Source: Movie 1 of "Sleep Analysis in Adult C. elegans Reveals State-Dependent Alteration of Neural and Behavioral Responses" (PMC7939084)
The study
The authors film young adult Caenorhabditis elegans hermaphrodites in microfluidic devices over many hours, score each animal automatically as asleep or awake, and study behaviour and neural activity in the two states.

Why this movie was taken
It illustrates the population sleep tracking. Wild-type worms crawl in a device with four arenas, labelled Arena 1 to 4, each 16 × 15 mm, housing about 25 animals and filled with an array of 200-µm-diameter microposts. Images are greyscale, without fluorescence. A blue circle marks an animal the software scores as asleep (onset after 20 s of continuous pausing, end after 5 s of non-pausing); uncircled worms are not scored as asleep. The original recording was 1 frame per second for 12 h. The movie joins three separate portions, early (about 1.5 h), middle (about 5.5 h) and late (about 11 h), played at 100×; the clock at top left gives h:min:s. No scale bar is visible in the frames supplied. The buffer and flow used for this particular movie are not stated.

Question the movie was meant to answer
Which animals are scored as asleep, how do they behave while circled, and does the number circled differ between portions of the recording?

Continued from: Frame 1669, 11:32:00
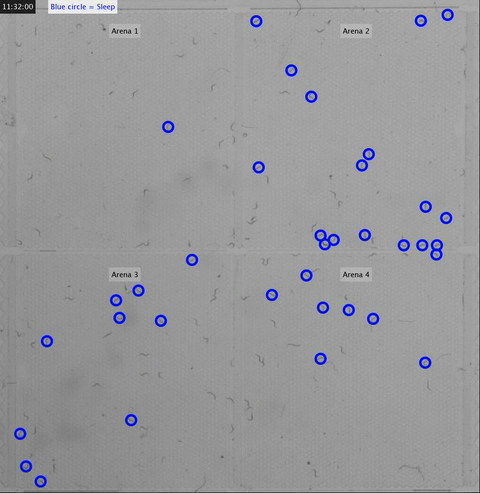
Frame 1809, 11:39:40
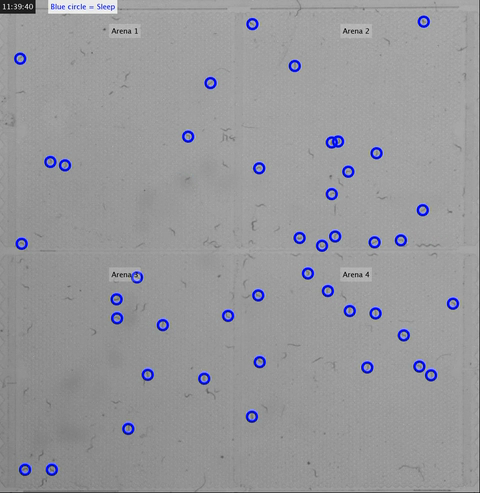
Sleep climbs to its highest level of the movie and then settles slightly lower: the scored count rises from 36 to 47 at 11:35:20, about 47% of animals if all are present, eases to around 40, and ends at 43. This makes the last decline a temporary dip. Arena 1 rises from one sleeper to six and Arena 4 from 8 to 12, while Arena 2 peaks at 20 and falls to 15, so the consolidation I described there did not last. Sleep drive probably stays high in every arena, with individual timing setting these shifts.

At Arena 2's lower wall, a touching pair loses both marks by 11:36:00, but the two bodies stay in contact and barely move for well over a minute, with a third uncircled worm still beside them. They look quiescent though unscored, probably because the software cannot separate touching bodies, so the count may miss some resting animals. A second pair differs: one worm moves about a body length away and is unmarked by 11:37:40 while the other sleeps on, losing its mark only by 11:39:30, when crawling-shaped bodies lie against it along the wall.

Contact also permits sleep: in central Arena 2, a worm falls asleep touching an existing sleeper by 11:38:20, and both stay marked. One Arena 4 site loses its mark by 11:35:40 and regains it by 11:38:20, perhaps the same animal resuming sleep.

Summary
Each worm crawls by passing body-wall muscle contractions along its body, and each switches between this locomotor state and quiescence. In other work, adult sleep in microfluidic chambers depends on the RIS and ALA neurons and increases with starvation (PMC6834590); no neuron is visible here. Early (01:23–01:56), 2–14 of roughly 100 animals are scored asleep (mean 7), falling from about 12 toward 6. Mid-recording (05:33–06:06), 19–35 are (mean 27), and late (11:06–11:39), 28–47 (mean 38), peaking at 11:35:20.

Bouts start and end at staggered times, and endings are no more clustered across the population than independent switching would give. From early to middle, sleep gains in two ways: sites go quiet about three times as often per awake worm (roughly 2 to 6 per hour), and marks are lost about 40% more slowly (0.47 to 0.29 per sleeper-minute). From middle to late, onsets rise again (to about 10 per hour) but the loss rate hardly changes (0.26). Some marks last over 20 min, many lapse and return, and most former sites later empty, so quiescence is reversible. Arenas 2 and 4 hold more than twice as many sleepers as Arenas 1 and 3 mid-recording; Arena 3 catches up late while Arena 1 stays lowest. Fasting, fatigue or confinement could drive the rise, but none is measured.

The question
The movie answers most of it. Circled animals, often short and curved, lie in all four arenas, in the interior and along walls. Most hold position, usually moving less than a third of a body length per bout, though some turn or creep by a body length without losing the mark, and many later resume movement.

The number clearly differs: 13 at 01:23:20 and 7 at 01:56:20, against 30 at 05:58:10, 37 at 11:14:10 and 43 at 11:39:40. The early and middle ranges never overlap. Middle and late ranges overlap, but about 70% of the late portion lies above the middle maximum of 35. This is one recording, sleep is inferred from pausing, responsiveness is untested, and touching worms can lie still yet go unscored, so the counts may be low where animals crowd.

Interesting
1. Sleep drive may outlast brief arousal. In the middle and late portions, 35–40% of lost marks are followed within 80 s by a new mark within about two-thirds of a body length, against 3–4% at mirrored control positions. Fairly sure that sites are re-used; less sure that the same worm truly woke, since small movements or contact could break a bout. Track identities at 1 Hz, deliver mild stimuli and compare return-to-sleep latency with RIS-impaired worms.

2. Neighbours within about a body length lose their marks together more often than chance (11 pairs, about 3 expected), yet in three close-ups (05:52:10, 11:28:50, 11:36:00) the touching bodies stay almost still after losing them. Body contact probably defeats the scoring more often than it wakes the worms, so touch-driven waking is not established. Moderately sure. Re-score touching pairs by posture, then compare true pair wakings with shuffled times and with touch-insensitive *mec-4* mutants.

3. Worms not scored asleep also change. Late, about 44% of unmarked worm-like bodies keep their place and shape over 10–20 s, against 15–18% early and in the middle. They also leave the walls: 58% of their area lies near walls early, then 47% and 44%, in a zone making up about 20% of the device. Low waking activity and weaker boundary following could reflect energy saving; in other work, starved worms were also less active while awake (PMC6834590). Moderate confidence in the change, low in the cause, because contact and short pauses also leave still worms unmarked. Measure waking speed and wall occupancy over time, with flow and food varied.

